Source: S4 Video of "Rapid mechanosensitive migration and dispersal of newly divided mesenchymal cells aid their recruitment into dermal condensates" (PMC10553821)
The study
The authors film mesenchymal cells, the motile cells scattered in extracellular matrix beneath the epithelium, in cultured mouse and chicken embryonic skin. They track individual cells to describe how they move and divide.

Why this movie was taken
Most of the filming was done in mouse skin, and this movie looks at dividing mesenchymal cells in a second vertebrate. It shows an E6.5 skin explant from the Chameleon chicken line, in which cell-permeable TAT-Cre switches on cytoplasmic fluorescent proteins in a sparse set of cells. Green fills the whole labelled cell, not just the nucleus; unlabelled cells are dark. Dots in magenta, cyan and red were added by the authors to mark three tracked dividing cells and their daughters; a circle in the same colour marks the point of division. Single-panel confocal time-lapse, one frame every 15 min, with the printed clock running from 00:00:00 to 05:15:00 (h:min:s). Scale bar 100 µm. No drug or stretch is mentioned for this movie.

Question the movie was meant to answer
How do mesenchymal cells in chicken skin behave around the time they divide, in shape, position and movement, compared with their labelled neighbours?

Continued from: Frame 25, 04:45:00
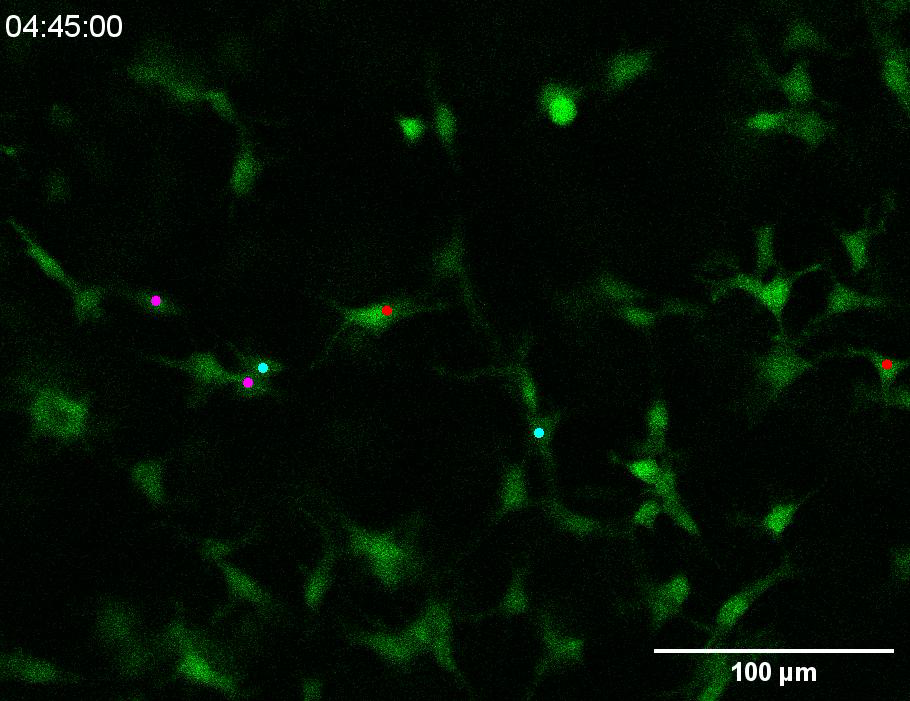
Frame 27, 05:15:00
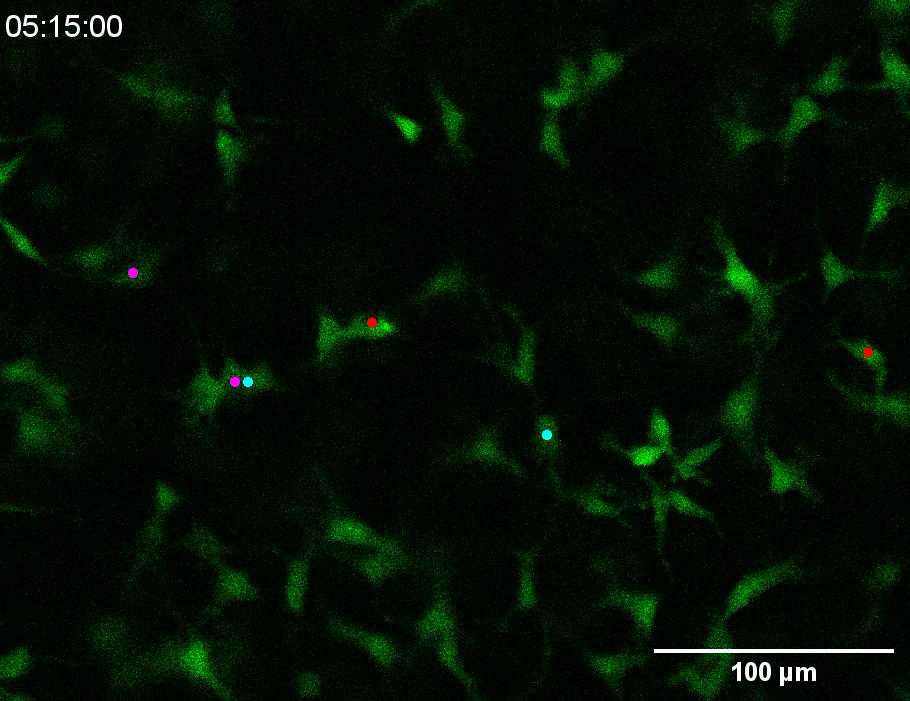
Mitosis continues among the unmarked cells while the tracked daughters settle into slower, undirected movement. The elongated neighbour reached by the left red-tracked daughter withdraws its processes within 15 min, becoming a bright sphere by 05:00 and two bodies about 23 µm apart by 05:15. The daughter shifts only about 8 µm, and one new body now overlaps it. Contact might have prompted the division, but isolated cells divide too, so coincidence is as likely.

The upper-centre sphere was indeed mitotic: its two compact daughters at 05:00 are about 12 µm apart, then elongate to about 23 µm. In contrast, a branched cell to the right compacts and brightens, then re-extends without dividing.

The right red-tracked daughter turns back about 11 µm, leaving its sister roughly 207 µm away, and the other tracked daughters mostly move 2–7 µm per frame, though the upper magenta one reaches 12 µm. The burst therefore looks transient, with outward polarity probably fading as ordinary protrusive searching resumes.

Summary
Chick dermal mesenchymal cells alternate between a spread, migratory form and brief mitotic rounding. Until about 02:00 the tracked cells extend and withdraw processes while moving modestly, typically about 5 µm per 15 min. The magenta-tracked cell is a sphere at 02:00 and two cells at 02:15; the cyan follows at 02:15 and 02:30, and the red at 02:45 and 03:00. Rounding and cleavage together take under 30 min in all three, and about a dozen unmarked cells also divide. Probably adhesion loss and cortical tension round the cell before an actomyosin ring cleaves it; neither was labelled.

Most daughters elongate within about 15 to 30 min, with processes often pointing away from their sisters, though one upper-centre daughter stays compact for about an hour. Renewed traction probably then drives a burst of travel in some daughters: the red sisters cover about 16 µm per 15 min from 03:15 to 04:30, reaching 103 µm apart by 03:45 and about 209 µm by 04:45. By 05:15 most movement has slowed and lost its outward direction. Most interphase neighbours stay branched or spindle-shaped and reposition more slowly.

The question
Dividing cells lose their processes, round up, split, and usually respread quickly, while most labelled neighbours keep migratory shapes. The movie answers this clearly for shape (02:00 to 03:15). It answers only partly for movement. Spheres usually stay near their site, but the red cell shifted about 18 µm while rounding. Daughters then separate: by 05:15 the red, cyan and magenta sisters are about 207, 127 and 62 µm apart. Several interphase neighbours moved under 10 µm while red daughters moved about 28 to 36 µm (03:15 to 03:45). Faster travel is not universal: the right cyan and lower magenta daughters mostly keep to the mothers' earlier pace. Only three chosen divisions were tracked, neighbours were not tracked systematically, and movement in depth is unseen.

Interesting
1. Sisters move unequally. From their division sites, the cyan daughters end roughly 98 and 28 µm away and the magenta ones about 94 and 32 µm, whereas both red daughters travel about 100 µm. A slow drift of the whole labelled field, about 11 µm since 02:15, is too small to explain this. Unequal inheritance of polarity or adhesions, or local matrix and crowding, could. The difference is clear in these pairs, but its cause is unknown. Track many pairs in 3D with actin and adhesion reporters.

2. Divisions sometimes occur close together: two at upper right about 30 µm apart by 01:15, then two upper-centre cells about 50 µm apart at about 04:00 and 05:00. Neighbours could be sisters with matched cell cycles, or share a local growth signal. Confidence is low; with so many divisions chance could suffice. Combine clonal labelling with a FUCCI reporter and compare with randomised positions.

3. Outward travel fades after about two hours, and by 05:15 daughters from different divisions sit together. Division may therefore mix and disperse cells. Confidence is moderate for slowing, low for function. Block division and measure mixing, with a matched migration control.

